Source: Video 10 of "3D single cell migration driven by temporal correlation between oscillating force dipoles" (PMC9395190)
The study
The authors place single fibroblasts in a cell-derived matrix (CDM), a soft, porous, fibronectin-containing 3D meshwork laid down by a confluent fibroblast layer that is then removed by lysis. They film the cells and the matrix deformation around them, and ask what distinguishes cells that migrate from cells that do not.

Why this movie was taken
Besides whole cells and drug-treated cells, the authors looked at cell pieces without a nucleus (cytoplasts) in the CDM. This movie is their example. It is a single grey-scale panel that looks like phase contrast, with no fluorescent marker visible; no drug treatment is mentioned. The cell line is not stated for this movie; it is probably NIH3T3 mouse fibroblasts, the main line of the study. The printed clock is in hh:mm and runs from 00:00 to 09:10; the interval is not stated, but is about 5 min judging from the number of distinct frames. Scale bar 25 µm.

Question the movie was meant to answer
How does a cell piece without a nucleus arise and behave in the matrix, and does it move, and if so how?

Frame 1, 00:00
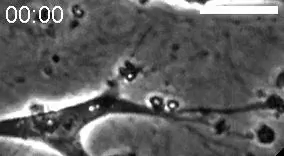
A fibroblast lies stretched within a fibronectin-containing meshwork left by earlier cells, anchored in several directions and under tension. Its phase-dense body narrows into arms: a long thin one running far along the matrix to a dark clump, a thicker one leaving the view on the opposite side, and a lower one bordering a rounded cell-free gap. A short spike rises where the long arm joins the body. The smooth, inward-curved edges between these extensions are what contractile cortex pulling between fixed attachments would produce.

In such cells, integrins grip the fibres, actin polymerisation extends the protrusions, and myosin II contracts the actin network. Microtubules help keep the long arms extended and polarised. Net movement needs an imbalance: one end must hold or advance while the other lets go. If an arm is strongly anchored while the body pulls away, it can thin and snap, leaving a membrane-sealed piece with cytoskeleton and energy supply but no nucleus. The movie asks whether such a piece can organise its own adhesion, contraction and release well enough to move, without new transcription or the nucleus as a bulky mechanical part.

No separate cytoplast can be identified yet. The broad region holds dark patches and refractile granules, probably nucleoli and vesicles, but no clear nuclear outline, so the nucleus cannot be placed with certainty. The scattered dark round bodies are probably remnants from lysis, and direction of travel cannot be judged from one frame.

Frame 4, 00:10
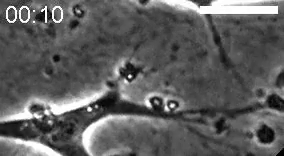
A neighbouring fibroblast, mostly out of view beyond the upper edge, appears to send a slender protrusion into the matrix. Only its short blunt tip shows at 00:05, but by 00:10 the dense process is almost 20 µm long, so it gained roughly 15 µm in 5 min. That is fast for a fibroblast. Actin polymerisation at the tip, with integrins gripping a fibre, is the probable driver. A faint line already lay ahead of it, so the process is probably following a matrix fibre, which would keep it narrow and straight. A process sliding into focus could exaggerate the speed.

The first fibroblast stays anchored without clear net movement. Its long arm still reaches the dark clump but looks thinner and less even, perhaps from some loss of tension or cytoplasm. Granules shift slightly within its body, and its upper margin becomes irregular beside an adherent particle, possibly local membrane ruffling. No piece has separated, so neither process can yet be called a cytoplast.

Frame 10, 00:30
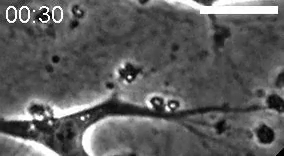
The neighbouring fibroblast has abandoned its thin process and started another. The process shortens to a blunt, dense tip by 00:15 and is gone from view by 00:20, a retraction of roughly 8-10 µm in each 5 min step. Weak grip at the tip followed by actomyosin pull would explain this. The faint line it followed remains, which supports a matrix fibre, though a retraction fibre could add to it. By 00:30 a broader, irregular protrusion emerges at the same place, probably driven by branched actin and renewed probing of the same route.

The anchored fibroblast pulls dense cytoplasm out of its short spike, leaving only a thin tether toward the adherent particle. Its granules drift 3-4 µm back toward the wide body, where dark, nucleolus-like spots become clearer, making that the likelier nuclear site. The long arm becomes straighter and more even, so the loss of tension suggested earlier was not sustained. No piece has detached.

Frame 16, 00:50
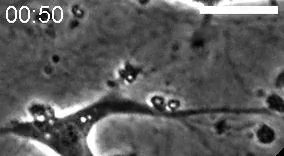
The anchored fibroblast now appears to be losing hold on the side away from its long arm. Its opposite arm stays thick and dense until 00:45, then within 5 min thins to a narrow, uneven strand with a ragged upper margin. Partial adhesion release, with contraction drawing cytoplasm inward, is the likely cause. The edge of the wide body beside the cell-free gap bulges outward by about 1 µm, which fits displaced cytoplasm. The long arm remains attached and straightens further, so tension along it persists. Where the spike had narrowed, a faint, thin sheet spreads out, so that site is not simply retracting.

An oval outline around the nucleolus-like spots, visible through 00:45, strengthens the case for the nucleus lying in the wide body. No piece has detached.

The neighbouring fibroblast narrows and withdraws its second protrusion by 00:40, pauses, then by 00:50 sends a dense-tipped process about 12 µm in a new direction. Repeated extension and retraction suggests exploration without lasting adhesion.

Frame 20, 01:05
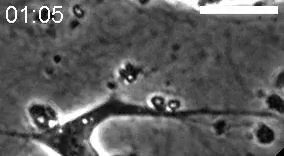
The anchored fibroblast continues to empty its arm on the side away from the long arm. The arm still has a broad base at 00:55, becomes a thin, uneven thread by 01:00 and a smoother one by 01:05, still joined to the body. Cytoplasm probably drains inward under cortical contraction while the far end holds, making this a retraction fibre rather than a separated piece. The body margin also pulls clear of the adherent particle, and the edge beside the cell-free gap bulges about 1.5 µm further. The sheet at the old spike gives way to a sharp point, and the long arm loses its slight curve, both fitting renewed tension. The dark nuclear spots remain in the wide body.

The neighbouring fibroblast extends its third process about 5 µm by 00:55, with side spikes at its tip, then withdraws almost all of it by 01:00. Branching apparently did not secure lasting adhesion. No cytoplast has formed.

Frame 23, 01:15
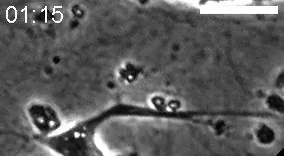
The fibroblast's body is now pulling away from its long arm, and the neck between them is being drained. Refractile granules near the neck move about 5 µm in 10 min toward the body and the lower arm, at a steady pace. The body's upper margin recedes by a similar distance, and the neck narrows to about half its earlier width. The body is probably shifting along its lower attachments while the long arm stays anchored. This is the geometry from which a piece could later be severed, but cytoplasm still joins the two.

The opposite thread becomes faint and slightly curved, as expected if it is losing tension. The old spike rounds off and leaves only a faint trace above it, so the renewed tension suggested at 01:05 did not last at that site. Meanwhile the long arm puts out a thin, denser side branch toward a nearby dark particle, a sign that it can still protrude locally. The neighbouring fibroblast shows no new process.

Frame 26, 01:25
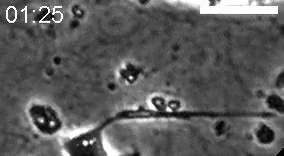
The fibroblast loses two holds in quick succession, and its body moves faster toward the lower arm. The body's corner pulls away from the particle beside the opposite thread, receding about 3 µm by 01:20 and 4 µm more by 01:25, by which time no continuous thread joins it. The granules move with it (about 1.5, then 2.5 µm), as expected if contraction hauls the body over its remaining attachments after rear release.

The old spike briefly sharpens at 01:20, as if stretched between the receding body and its anchor. By 01:25 it is gone and the bend of the arm has dropped about 2 µm, so that anchor probably failed and let the arm recoil. The neck is now a strand about 1.5 µm wide, and the nearby arm looks thinned or split into two strands, probably from cytoplasm loss. The side branch has withdrawn, but the long arm remains attached. Cytoplasm still bridges arm and body, so no cytoplast has formed.

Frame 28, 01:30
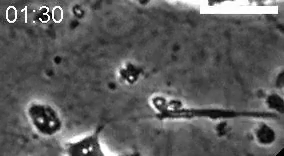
The long arm has now broken from the fibroblast's body, producing the probable cytoplast. The neck loses its dense cytoplasm within one 5 min step: the body keeps only a short stump, and the arm's near end lies about 16 µm further away, beside the two refractile particles. A faint line still spans the gap, either a residual membrane tether or a matrix fibre, so complete sealing is not certain. The nucleolus-like spots were last seen in the body, so the arm probably has no nucleus.

Continued hauling by the body, whose granules move another 2 µm or so toward the lower arm, probably stretched the drained neck until it failed. The piece's far end holds while its dense cytoplasm shifts roughly 10 µm toward that end and thickens there. Elastic recoil and myosin-driven contraction toward the held adhesions could both contribute; the 5 min interval cannot separate them. This is retraction after severing, not yet evidence of self-directed migration.

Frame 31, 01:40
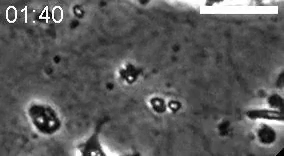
The probable cytoplast is now well clear of the fibroblast and hauls its trailing end along the former arm, about 17 µm by 01:35 and 11 µm more by 01:40. The slowing fits dissipation of elastic tension after severing, with actomyosin contraction probably adding to it. A refractile feature inside the piece, perhaps a vesicle or fold, travels about 13 µm in the second step, so its contents move along with the rear. The rear becomes blunt and thick, and dense cytoplasm fills the previously thin portion reaching out of view. I can no longer confirm that the far end holds, as I wrote at 01:30, so shortening and whole-piece movement cannot be separated.

The refractile particles stay behind, showing they were not part of the arm. The fibroblast's body continues toward its lower arm, leaving view, and narrows into a tapered tail. Its stump lengthens and darkens, either refilling with cytoplasm or protruding anew.

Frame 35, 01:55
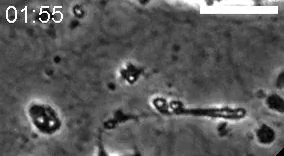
The probable cytoplast now migrates by itself, and in the opposite direction: the end I called trailing at 01:40 has become its leading protrusion. It advances about 8 µm by 01:45, as a knobbly, dense tip, then about 14 µm to the refractile particles by 01:50. By 01:55 an irregular front lies some 24 µm further, joined by a thin strand, retracing the former arm. Actin-driven extension along this ready-made track is likely, though front material could include remnants of the fibroblast's tail.

The far end comes into view at 01:50 and moves about 8 µm forward by 01:55 with its vesicle-like inclusions, so the rear has released and follows. The whole slender piece shows no recognisable nucleus. By 01:55 nearby particles ahead and behind shift roughly 0.5 µm inward, hinting at contractile traction on the matrix from both ends.

The fibroblast's stump fades to a thin thread as its body leaves view, so it was not protruding anew.

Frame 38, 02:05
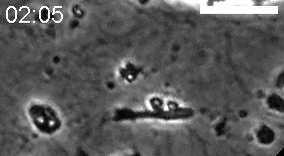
The cytoplast is now in the rear-retraction half of its migration cycle. Its rear advances about 9 µm by 02:00 and 7 µm more by 02:05, while its front holds at first, then slips back about 2 µm. The piece shortens from roughly 45 to 25 µm. Actomyosin contraction against the better-anchored front probably drives this, with rear adhesions releasing. Dense cytoplasm thickens the thin strand behind the front, and the rear's paler interior turns uniformly dense as the piece compacts. Front and rear are now one continuous body, so the irregular front was probably the cytoplast's own protrusion, even if it has merged with fibroblast remnants.

The refractile particles shift about 1 µm forward as the rear passes alongside, suggesting that the piece drags them or the nearby matrix. Small dark specks lie along the vacated path, perhaps shed membrane, though debris uncovered by the rear would look the same. Extension followed by rear retraction makes this displacement more than recoil.

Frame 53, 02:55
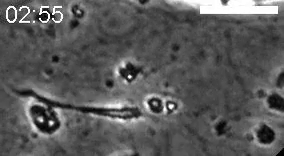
The cytoplast pauses in a tug-of-war between its two ends, then rebuilds one front and completes a second migration cycle in the same direction. By 02:10 its front has withdrawn and its rear has come in, shortening the piece from about 24 to 20 µm. Until 02:35 it repeatedly lengthens and shortens between roughly 20 and 27 µm: thin dense tips push out at both ends at 02:15 and again at 02:30, and are drawn back in between. Protrusion at both ends opposed by contraction would explain this, with neither end dominating, so the piece stays in place with ragged edges and a paler interior.

Polarity then returns: a thin front appears by 02:40, and by 02:45 a knob-tipped protrusion has advanced about 12 µm while the rear holds. By 02:55 the front gains another 24 µm and bends past the large dark body, while the rear releases and follows by about 18 µm. Renewed actin assembly and front adhesion, then contraction and rear detachment, probably drive this. The bend suggests guidance by a fibre or the obstacle.

The refractile particles stay behind, so they are not cargo. This restart about an hour after severing cannot be leftover recoil, so the piece evidently repolarises without a visible nucleus.

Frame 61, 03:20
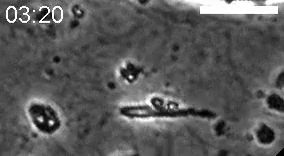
The cytoplast reverses polarity: its former front fails and its former rear becomes the new front. By 03:05 the old front, beside the large dark body, has thinned to a beaded strand. The dense rear has slipped about 5 µm toward it, while a thin process from that rear reaches toward the refractile particles. This process could be a retraction fibre or a new protrusion along a matrix fibre, but by 03:10 it fills with dense cytoplasm and carries a knob.

The new front and its knob surge about 15 µm by 03:15, then the front gains only 4 µm by 03:20. The new rear withdraws about 10, 16 and 5 µm in successive steps, becoming blunt around a pale interior. Length stays near 30 µm from 03:10, so protrusion and retraction are closely matched, probably by actin assembly ahead and actomyosin contraction behind.

The refractile particles and a dark particle near the rear shift 0.5-1 µm, mostly along the direction of travel, hinting at matrix drag. Evidently neither end is permanently committed to leading, and switching needs no visible nucleus.

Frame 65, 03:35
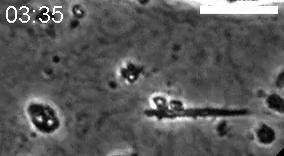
The cytoplast keeps its reversed polarity and takes another step in the new direction, but protrusion and retraction are now separated in time. By 03:25 its front surges about 11 µm while the rear follows by only 2 µm, stretching the piece from roughly 31 to 40 µm. The front then stalls and, by 03:35, slips back 1-2 µm, leaving a faint line ahead that could be a retraction fibre or a matrix fibre. Meanwhile the rear comes in steadily, about 3 µm per 5 min, shortening the piece to about 33 µm.

A burst of actin assembly followed by actomyosin contraction and gradual rear release probably explains this sequence. The pale rear region narrows and turns dense as the rear closes up, as it did at 02:05.

The refractile particles and a dark particle beside the front shift about 1 µm forward. Inward pulling alone would not move the front one this way, so matrix drag, or relaxation as front grip weakens, is more likely.

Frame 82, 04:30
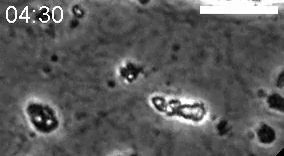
The cytoplast reverses twice more, then lets go at both ends and rounds up. By 03:45 its front has slipped back about 3 µm, while a dense patch appears along the track beyond its rear. By 03:55 that side is a continuous process ending some 16 µm out, and the former front has withdrawn another 13 µm. The new lead fails within 5 min, pulling back about 12 µm. The opposite end then extends roughly 14 µm by 04:10, bending past a dark particle, and is gone by 04:20. Each end evidently re-protrudes along the matrix but cannot keep its grip.

By 04:20 the cytoplast has shortened from about 34 to 13 µm, with a dark rim, bright halo and pale interior, and by 04:30 it is still shorter and wider. Cortical actomyosin contraction after adhesion loss probably thickens it; the pale centre is likely optical thickness, not emptied cytoplasm. Particles on one side drift about 0.5 µm away from it, as expected if matrix tension relaxes. Whether this is a pause or failing viability cannot yet be told.

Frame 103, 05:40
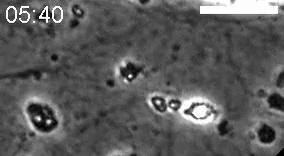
The cytoplast keeps trying to spread from its rounded state, fails each time, and rounds up again. A short process reaches about 4 µm toward a dark particle by 04:40 and is gone by 04:45. A stronger attempt follows: by 04:55 a dense-tipped process is out some 6 µm, with a small side knob that could be a bleb, and by 05:00 it extends about 11 µm, past the dark particle, while the rounded part narrows as if feeding cytoplasm into it. This argues against the piece having died when it rounded at 04:20. The grip does not last: within 5 min the process loses about 9 µm, as contraction against weak front adhesion would produce.

Dense cytoplasm then appears on the opposite side, beside the smaller refractile particle, at 05:05 and again at 05:20, so the two ends probably still compete. By 05:25 both have retracted. The piece stays about 10 µm long to 05:40, its rounded part shifted only 2-3 µm, with a bright interior and halo. Cortical contraction with weak adhesion probably keeps it thick; its uneven, changing margin suggests residual cortical activity, though slow deterioration remains possible.

Separately, a cell beyond the view extends a slender process some 15 µm into the matrix by 05:15, which is thicker by 05:40. Its identity is unknown.

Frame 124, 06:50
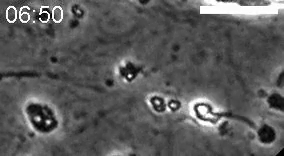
The cytoplast is still alive and keeps re-forming a protrusion, so its rounding looks more like a reversible adhesion failure than the slow deterioration I left open. At 05:50 it shows short spikes at both ends. By 06:00-06:05 one end has become a dense process about 8 µm long; most of it is lost by 06:10, and from about 06:20 to 06:40 the piece is nearly circular with a bright halo, as cortical tension would shape a weakly attached piece. Then, between 06:45 and 06:50, it sends a much longer process, about 14 µm, that curves toward a large dark round body. That is at least 2.5-3 µm per min, much like the fast process of the intact neighbouring fibroblast at 00:10, so protrusive capacity is not lost. Its rounded part shrinks and becomes irregular, so cytoplasm and folded membrane probably feed the process while actin assembly drives it along a fibre. The rounded part barely moves, so this is repolarisation, not yet migration.

The unidentified neighbouring cell loses about 14 µm of its process between 06:05 and 06:15, then regrows it. A nearby particle shifts up to 2 µm toward this track and returns by 06:25, perhaps reflecting elastic matrix recoil. The faint line ahead could be a matrix fibre.

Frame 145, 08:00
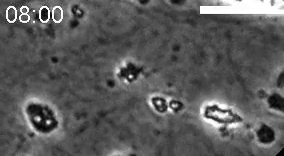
The cytoplast starts another migration step, loses its front twice, and gains only a little ground. By 06:55 its process reaches the dark round body and continues backward as a straight dense strand alongside the rounded part, as if the piece were aligning on a fibre. By 07:00 the process has thickened about threefold, while the rounded part shrinks and its rear edge moves about 2 µm forward. Cytoplasm has evidently been pushed or drawn into the process. The front then gives way within 5 min: by 07:05 its dense part is back by about 6 µm, with only a thin thread still pointing at the dark body. It regrows about 3 µm by 07:15 and loses about 4 µm again by 07:25, leaving the piece about 11 µm long instead of 19. The rear hardly moves meanwhile, so front adhesion probably yielded to cortical contraction.

Unlike after earlier failures, the piece does not become round again. It keeps a dense, pointed end on the same side, regains 1-2 µm there, and its rear creeps another 1-2 µm, so the body ends 3-4 µm further along. This suggests weak but persistent polarity. Particles on both sides lie up to 0.5 µm closer to it by 08:00, hinting at residual traction on the matrix. Its ragged rim suggests an active cortex, but the bright halo means it remains thick and poorly spread.

The unidentified neighbouring cell has withdrawn its process from view by 07:25.

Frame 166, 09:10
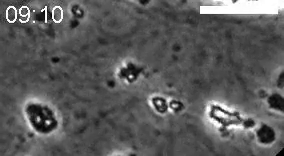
The cytoplast rebuilds a front along the same axis and this time keeps its hold, but turns little of it into movement. The pointed end advances about 3 µm by 08:15 and 1 µm more by 08:25, then stays put. The rear follows by only about 2 µm over the whole 70 min, so the piece lengthens from roughly 12 to 15-16 µm. A short burst of actin assembly, then front adhesion balanced against weak contraction, would explain this.

The front condenses into a dense knob beside the dark round body. A small speck lay there at 08:00, so the knob may be gripping or covering a particle. By 09:10 the neck behind the knob has thinned and the adjoining margin is ragged, which suggests cortical pulling on a held tip; no separation is visible.

The bright halo persists, so spreading remains poor. Nearly eight hours after severing, the piece still protrudes and keeps polarity without a visible nucleus, but its full migration cycles were confined to the earlier hours.

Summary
A fibroblast moves through the matrix by protruding, gripping, contracting and releasing, and here uneven release cut off part of the cell. From 00:50 to 01:25 the fibroblast lost its hold on one side and hauled its body toward its lower arm, while its long arm stayed anchored. The neck between them drained, and at 01:30 it gave way, with a faint line still spanning the gap. The arm first retracted, probably partly by recoil, then by 01:45-02:05 protruded back along its old track and drew in its rear. It paused with both ends extending and withdrawing, completed a second cycle by 02:55, reversed polarity by 03:20 and reversed twice more by 04:10. Both ends then failed, and it rounded by 04:20-04:30. Later it re-protruded repeatedly, most strongly at 05:00, 06:05 and 06:50-07:00 and each time on the same side, but lost each of these fronts within about 10 min. It shifted only about 10 µm that way between 04:30 and 09:10, ending with a held but poorly productive front. Actin assembly, actomyosin contraction and integrin adhesion are the probable machinery; none was labelled.

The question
The movie answers partly. The origin is fairly clear: the anchored arm thins while the body pulls away (01:15) and separates at 01:30, although complete membrane sealing is not resolved. The piece does move. Protrusion followed by rear advance (01:45-02:05, 02:45-02:55) and travel in the opposite direction (03:10-03:35) cannot be explained by recoil alone. Movement is intermittent and follows a narrow track. In most steps front and rear alternate, but at 03:10-03:20 they advance together at nearly constant length. It then largely stalls from 04:20. Lack of a nucleus is inferred from the nucleolus-like spots last seen in the body, without a DNA label. In other enucleated cells, polarity and migration in 1D and 2D are reported to survive, while proper mechanical responses and 3D migration need the nucleus (PMC7500557); the track-bound movement here is closer to the 1D case. The piece also strains its surroundings: particles beside the track, some several µm from it, swing back and forth by about 1-2 µm between 03:05 and 03:40 as it travels, while a distant particle stays within about 0.2 µm, and the swings nearly stop once it rounds. Without labelled fibronectin, fibre displacement itself is not shown.

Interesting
1. The cytoplast's ends swap roles repeatedly (03:20-04:10). Neither end may be fixed as front, with adhesion failure at one freeing the other to lead. The reversals are clear, the cause is a guess. Live paxillin and myosin II imaging, with local Rac1 photoactivation at the rear, could test it.

2. The piece stops completing migration cycles about three hours after severing, yet it can still extend about 14 µm within 5 min at 06:50 and holds a front at 09:10. Adhesion or its maturation may therefore fail before protrusion does. Unreplaced short-lived proteins, falling energy or a locally poor matrix could explain this. The decline is clear in this one example, its cause unknown. One could compare many cytoplasts with and without cycloheximide, measure ATP, and image paxillin and fibronectin.

3. The cytoplast retraces the former arm's path by 01:55. The fibroblast may have left aligned fibres or adhesive membrane there. I am moderately sure of the path, unsure of the guide. Labelled fibronectin and a membrane dye, plus laser cutting of the track ahead, would separate these.

